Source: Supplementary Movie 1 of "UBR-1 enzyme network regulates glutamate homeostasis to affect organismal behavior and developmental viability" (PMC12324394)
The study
The authors use C. elegans genetics, imaging, proteomics and behaviour assays to ask what UBR-1 does in the nervous system and in development. Its human counterpart, UBR1, is linked to Johanson-Blizzard Syndrome.

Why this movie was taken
It is part of the first look at swimming, which the authors call high-intensity locomotion, as distinct from crawling on solid plates. Two adjacent wells of a 96-well plate lid are filmed through a stereoscope with a colour camera. Left well: wild type (wt). Right well: ubr-1(tm5996), an out-of-frame deletion, a likely null. Each well has 4 adult animals in 20 µl of buffer (M9 + 0.01% Tween-20). There is no fluorescent marker; worms appear dark on a pale background. The clip is 20 s long, cut from a 5-min recording; no clock is visible in the first and last frames. The scale bar is labelled 200 pixel. A black box, if it appears, marks an animal used for still images. The red mark between the wells is not explained.

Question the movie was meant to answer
How do animals of each genotype move in liquid, and does their swimming differ in any way?

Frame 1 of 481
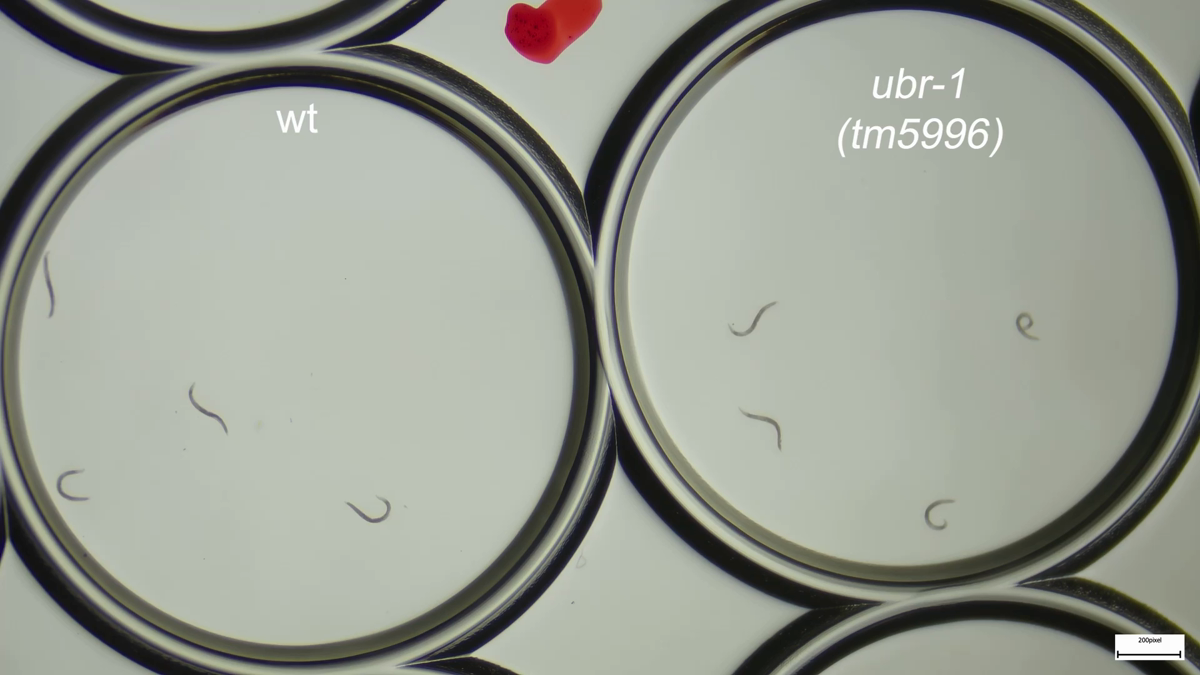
Each adult worm swims by alternately contracting dorsal and ventral body-wall muscle. Cholinergic motor neurons excite one side while GABAergic neurons relax the other, and stretch feedback helps pass each bend along the body. In other work, wild-type worms in water replace the crawling S-wave with a longer-wavelength bend, so the body flips between opposite C shapes roughly twice a second. UBR-1 is an E3 ligase that marks selected proteins for degradation. Earlier studies linked its loss to excess glutamate and stiff, poorly bending reversals on plates, so the motor circuit is a plausible place for a swimming defect. The fast rhythm of swimming tests that circuit harder than crawling does.

All four animals in each well are held at one instant of their movement. The wild-type worms include a C, a deep hook and two shallower, nearly extended bodies, which fits animals caught at different phases of the stroke. The mutants show a similar range, except that one is curled so tightly that its body closes into a loop. That could be a persistent coil, perhaps from unbalanced dorsal and ventral drive, or a momentary deep bend or turn. One frame cannot separate these, nor give beat rate; how long each posture lasts will.

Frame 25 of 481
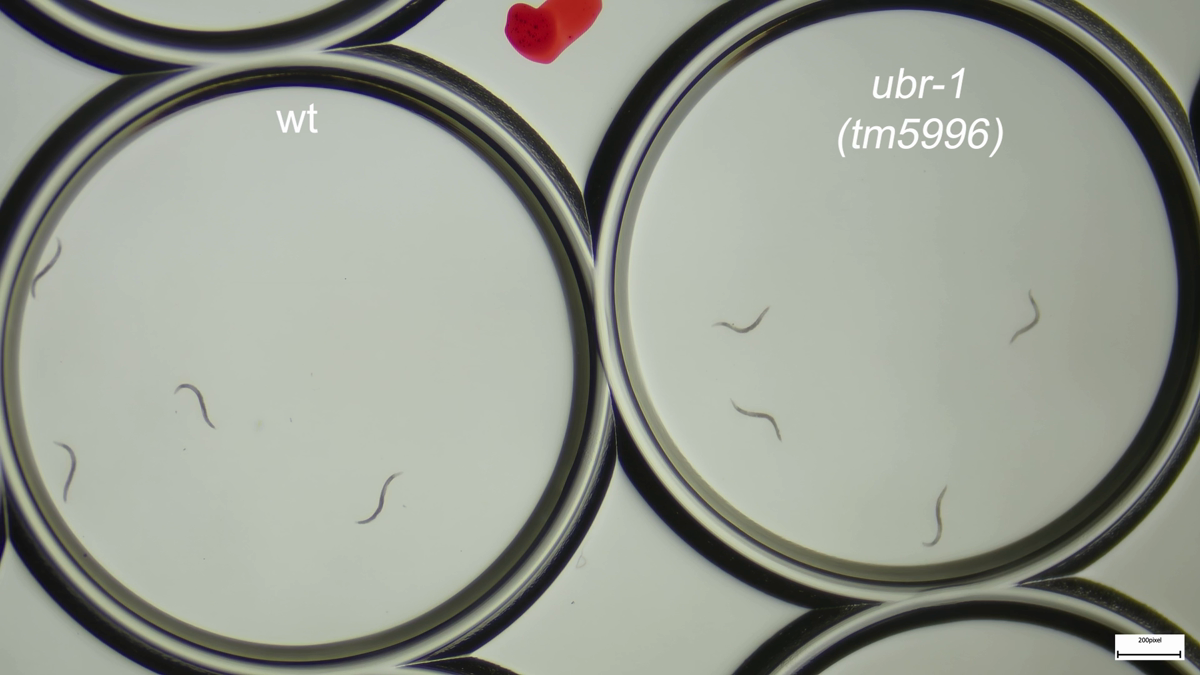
Wild-type motor circuits are alternating dorsal and ventral drive on a steady cycle: the central worm and the one by the wall pass through opposite bends and regain nearly the same posture after about two-thirds of a second. That is roughly 1.5 cycles per second here, a little slower than the figure I quoted earlier.

Two mutants break that alternation. The looped animal stays tightly curled for at least a third of a second, then opens and resumes bending. The lowest one curls further and holds the same-sided bend for about two-thirds of a second, a whole wild-type cycle, before straightening into a shallow S. The loop was therefore a held but reversible posture, neither paralysis nor a permanent coil. Probably the switch to the opposite muscles was delayed, through prolonged excitation or weak cross-inhibition, although a deep voluntary turn could look alike.

The other two mutants keep beating, so the rhythm generator still works. One second cannot show whether curling recurs.

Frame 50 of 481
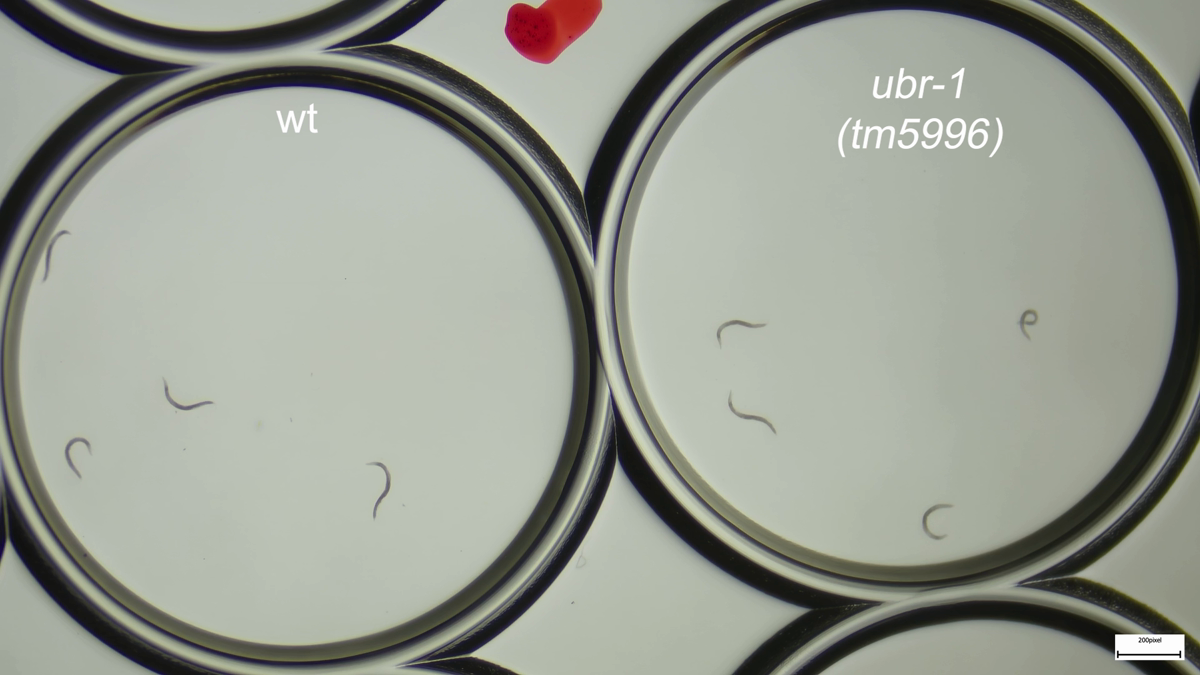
The wild-type motor circuits hold their rhythm: all four worms bend to opposite sides and regain similar postures after about 0.7 s, supporting the earlier 1.5 cycles per second.

Curling recurs in the mutant well. The animal nearest the far wall opens into a shallow S, hooks, then closes into a loop and stays looped for at least half a second, still curled at the end. A normal stroke would have reversed by then, so one side's muscles probably stay active while the other fails to take over. The lowest mutant does switch sides this time, but then keeps a C for about a third of a second. Its earlier curl was therefore not a fixed one-sided bias.

The other two mutants alternate without looping, but seem to need nearly 0.9 s per cycle, perhaps because each side switch is delayed; this sampling is coarse. Excess glutamate altering motor drive could explain both features, but posture alone cannot identify the neurons.

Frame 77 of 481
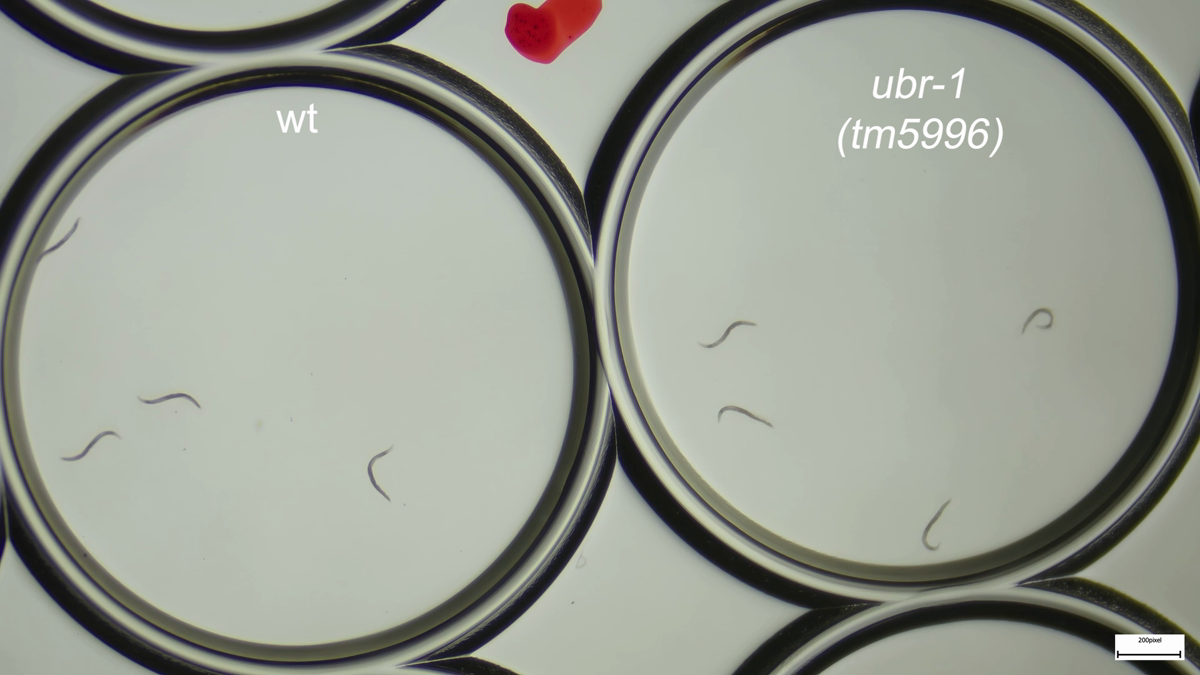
Both genotypes keep alternating dorsal and ventral drive, and all four mutants now switch sides. The central wild-type worm goes from one bend to its opposite and back in about 0.7 s, as before. The mutant upper left of its neighbour regains its posture after 0.8–0.9 s. The lowest mutant reverses its C but, after 1.1 s, is only starting the next same-sided bend; its last two opposite Cs are about 1.4 s apart, roughly twice the wild-type cycle. Their circuits can thus make the switch, but probably pass control between sides more slowly.

The mutant nearest the far wall releases its loop and extends into a shallow S within about 0.3 s, then curls nearly closed again about a second after the last loop. This episodic curling suggests intermittent over-persistence of one side's drive, though how long the new curl lasts is unseen.

One wild-type worm also closes into a loop beside the wall, but extends within about 0.2 s. I therefore put too much weight on looping itself; its duration and recurrence are the better distinction.

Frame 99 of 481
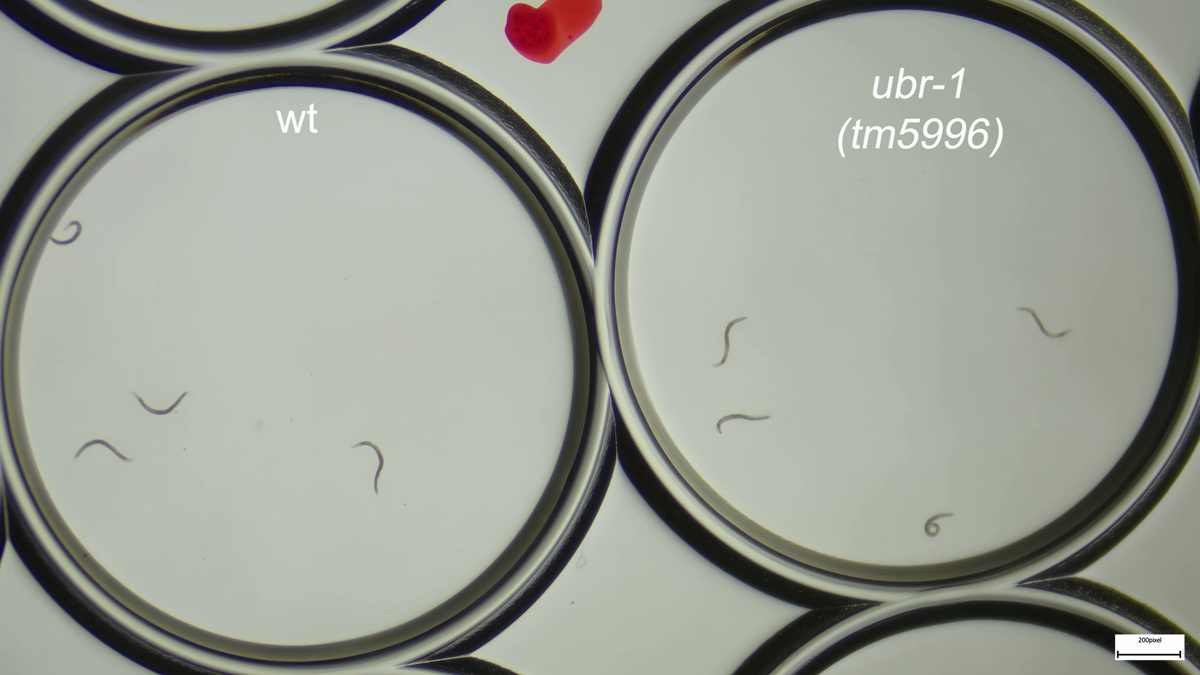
The ubr-1 circuits again hold one side's drive past the point where wild-type circuits switch. The mutant nearest the far wall stays looped for about half a second, then opens into an S within about 0.3 s, answering the question left from its last curl. The lowest mutant holds a same-sided bend for the full 0.9 s, tightening into a loop that has not released. Its curl stays concentrated at the head end, the end that leads and starts each stroke, so passage of the bend down the body may be failing as well as side switching. In other work, stretch feedback through B-type motor neurons carries forward bends along the body; weak coupling or prolonged local excitation could trap one here.

Both mutants curl the head toward the same side as in their earlier loops. That would also fit repeated deep head turns, which in escape turns on plates are ventral (PMC3614513), but which side is ventral cannot be seen here.

The other two mutants still alternate, one regaining a similar hooked bend after about 0.9 s. Wild-type worms keep their 0.6–0.7 s cycle. The wild-type worm by the wall curls deeply again, but only at the end, so its duration is unknown.

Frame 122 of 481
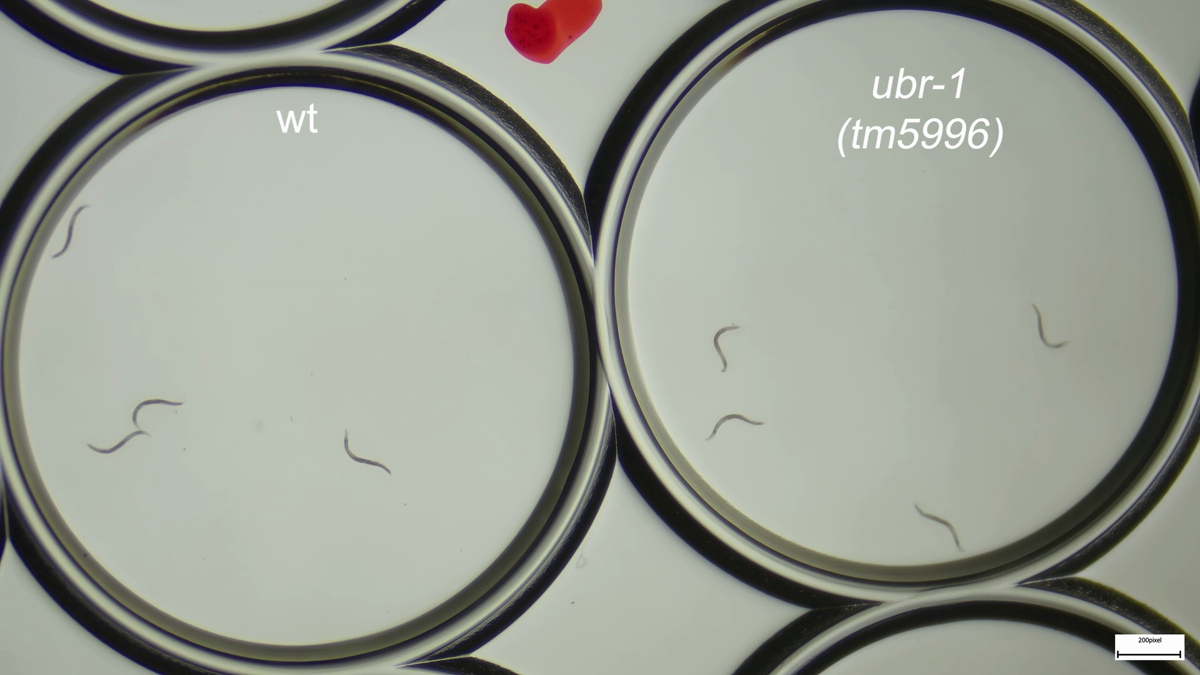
A wild-type circuit can also hold one side's drive. The worm beside the wall stays coiled for at least 0.6 s, about a full cycle for its neighbours, before it uncoils into a shallow S. This is its second coil, so I was wrong to treat duration and recurrence as cleanly separating the genotypes. Coiling may be a normal deep turn, or a response to touching the wall, that occurs more often without UBR-1; four animals per well cannot settle that.

Beat period remains the steadier difference. The three other wild-type worms each regain their starting posture in just over 0.6 s. In the mutant well, the lower of the left-hand pair needs about 0.8 s, while its neighbour holds a same-sided C for nearly half a second, as if handover between dorsal and ventral motor neurons is slow. The lowest mutant keeps its loop for another third of a second or so, then unrolls into an S. The mutant nearest the far wall hooks deeply but releases without closing a loop, so its curling is not obligatory.

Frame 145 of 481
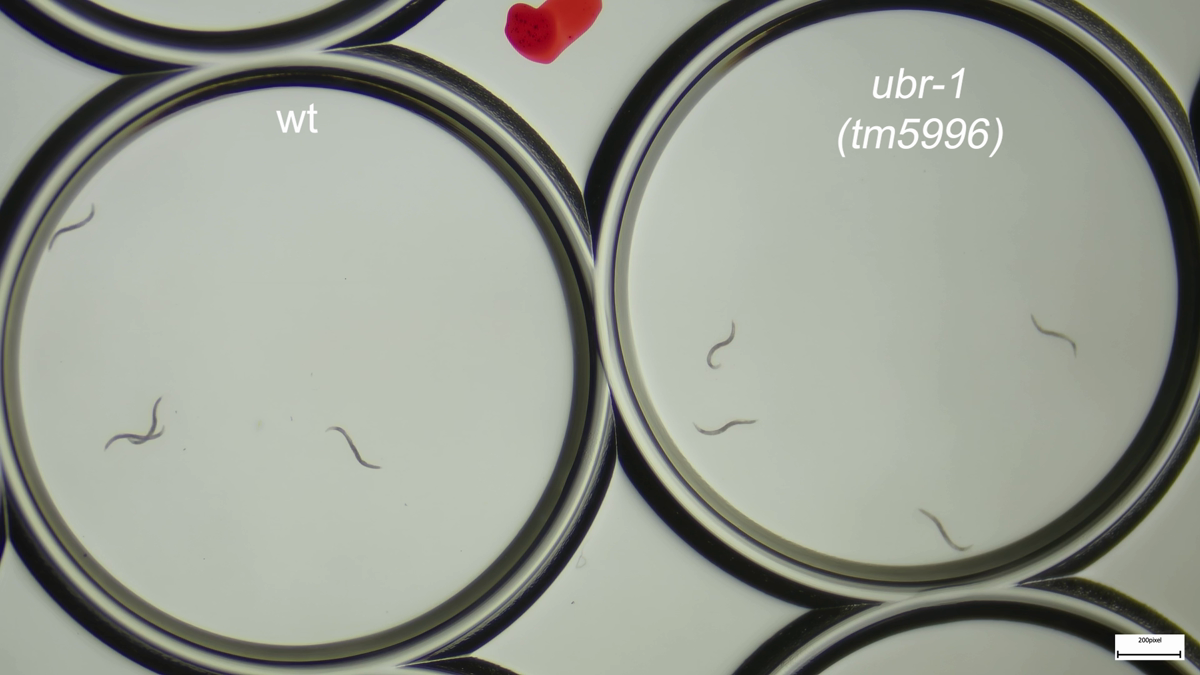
One *ubr-1* animal stops swimming forward. The upper left-hand mutant finishes a stroke, lies almost straight for about a quarter of a second, then bends its head end into a hook that it keeps for a third of a second without passing it down the body. Its forward motor circuit has probably been disengaged, as happens before a reversal, though a pause or a turn would look alike so far.

The other three mutants run a clean alternating rhythm, and no worm of either genotype closes into a loop over this second. The two that curled repeatedly, nearest the far wall and lowest in the well, now pass bends from head to tail and regain similar postures after 0.7–0.8 s, as does the lower of the left-hand pair. Wild-type worms away from the wall need just under 0.7 s. Slow beating is therefore not simply time lost to loops, but the difference is smaller than the 0.9 s I gave earlier.

The wild-type worm by the wall is slow to restart after its coil. It bends to the same side twice over nearly a second, straightening between, without an opposite C. Slow recovery from coiling is therefore not peculiar to worms lacking UBR-1.

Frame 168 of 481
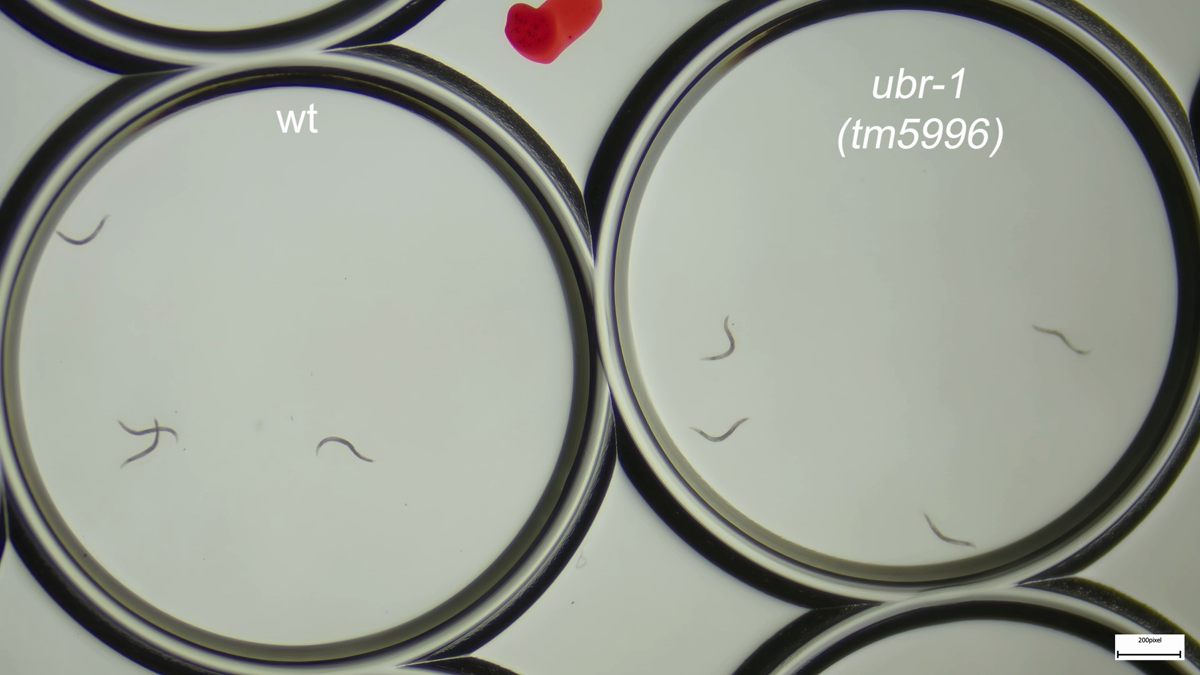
The upper left-hand *ubr-1* animal now swims backward. Its new bends arise at the tail end and move toward the head, the opposite of its earlier strokes, and its body drifts tail-first. The same-sided C it shows for about 0.6 s is this backward wave shifting slowly along it. In other work, forward and backward movement use different oscillators, with A-class motor neurons driving backward movement (PMC5780044), and UBR-1 is needed in the premotor interneurons of the reversal circuit (PMC5931689). Reversals of *ubr-1* worms on plates are stiff; here the body still bends deeply, so slow timing is the more obvious feature.

Among worms swimming forward, the rhythms overlap. The central wild-type worm, bending deeply to both sides, needs 0.9–1.0 s to regain its arch, longer than the three forward-swimming mutants (0.7–0.8 s). The two crossing wild-type worms switch sides in about a third of a second, fitting a cycle near 0.65 s. Individual bouts therefore cannot separate the genotypes.

That crossing pair briefly bends together, first to one side and then the other, before falling out of step. Contact may be feeding back through stretch sensing here, though two worms of similar rhythm could also coincide by chance. The wild-type worm by the wall curls almost closed but extends within about 0.2 s, a deep stroke or turn promptly released.

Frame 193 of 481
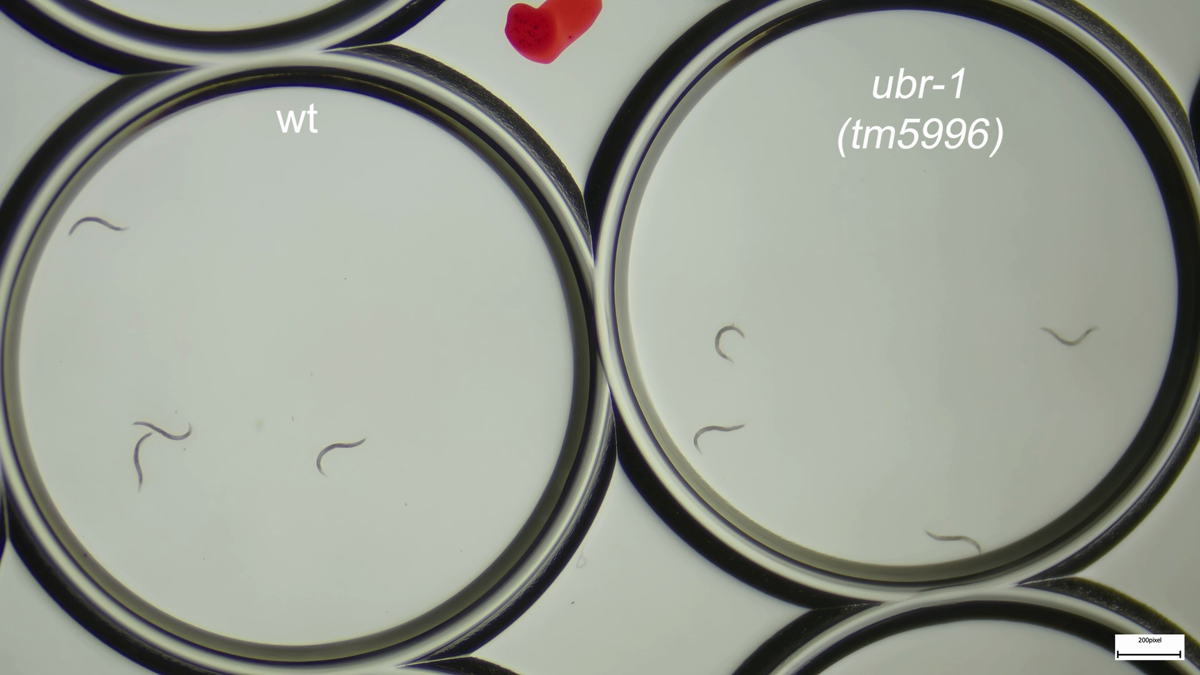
The *ubr-1* reversal continues, very slowly. The upper left-hand mutant forms an opposite bend at its tail, and this C tightens as it moves toward the head over at least 0.7 s. A forward swimmer would have completed a full cycle in that time. What looks like a held posture is therefore a backward half-stroke in progress, perhaps because A-class motor neurons or their premotor drive switch sides slowly; muscle is clearly contracting.

The other three mutants swim forward at or close to wild-type pace. The one nearest the far wall regains its posture after about 0.7 s, the lower left-hand one after 0.8 s and the lowest after 0.8–0.9 s, against 0.6–0.7 s for the crossing wild-type pair and their neighbour by the wall. Losing UBR-1 therefore does not fix the forward rhythm at a slow pace.

The central wild-type worm also keeps a same-sided bend for about half a second, curling nearly closed, but opens within about 0.2 s and resumes alternation along a new body axis. That fits a reorienting turn.

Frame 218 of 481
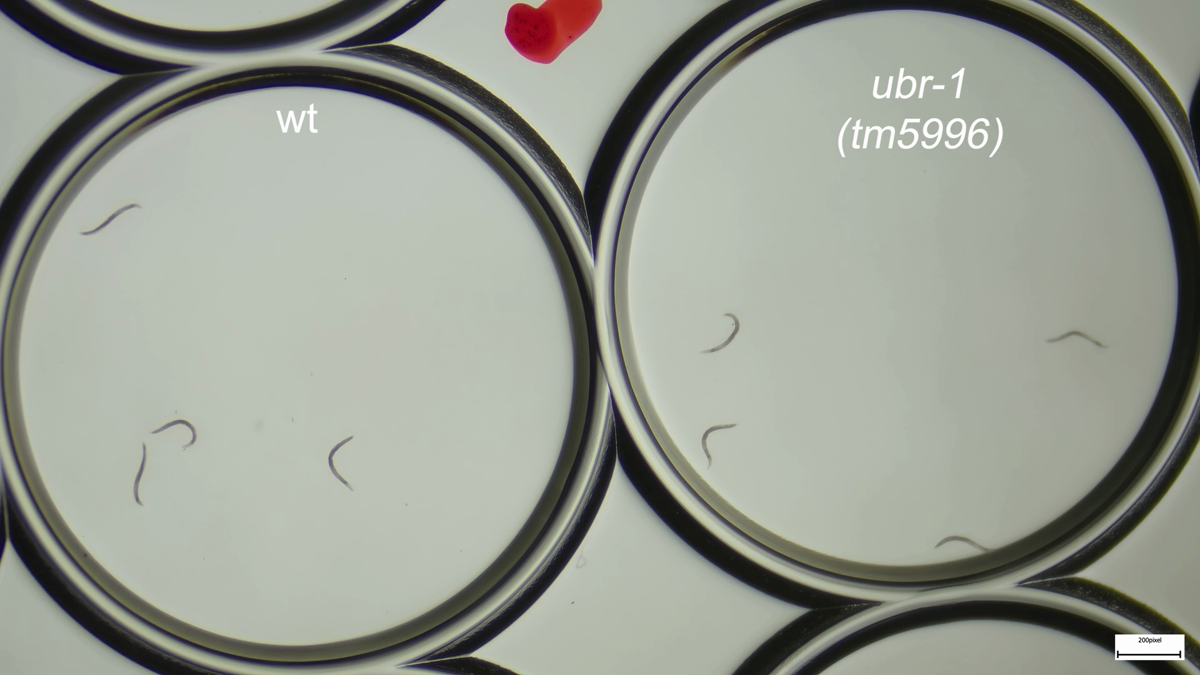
The backward-swimming *ubr-1* animal completes one long half-stroke and starts the next. The upper left-hand mutant keeps its C for another half second, about 1.2 s in all, while the bend moves on to the head. The opposite bend then appears at the tail and grows there. Dorsal-ventral handover is thus slow but orderly, proceeding from tail to head as a backward wave should.

The forward rhythm varies among the other mutants. The one nearest the far wall cycles in about 0.7 s, close to the crossing wild-type pair and their neighbour by the wall; the lower left-hand mutant needs just over 0.8 s, and the lowest 0.7–0.9 s.

The central wild-type worm curls deeply again, but uncurls within about 0.2 s, swinging its body axis through roughly a right angle before it bends to both sides. That supports a reorienting turn made during forward swimming, unlike the mutant's reversal.

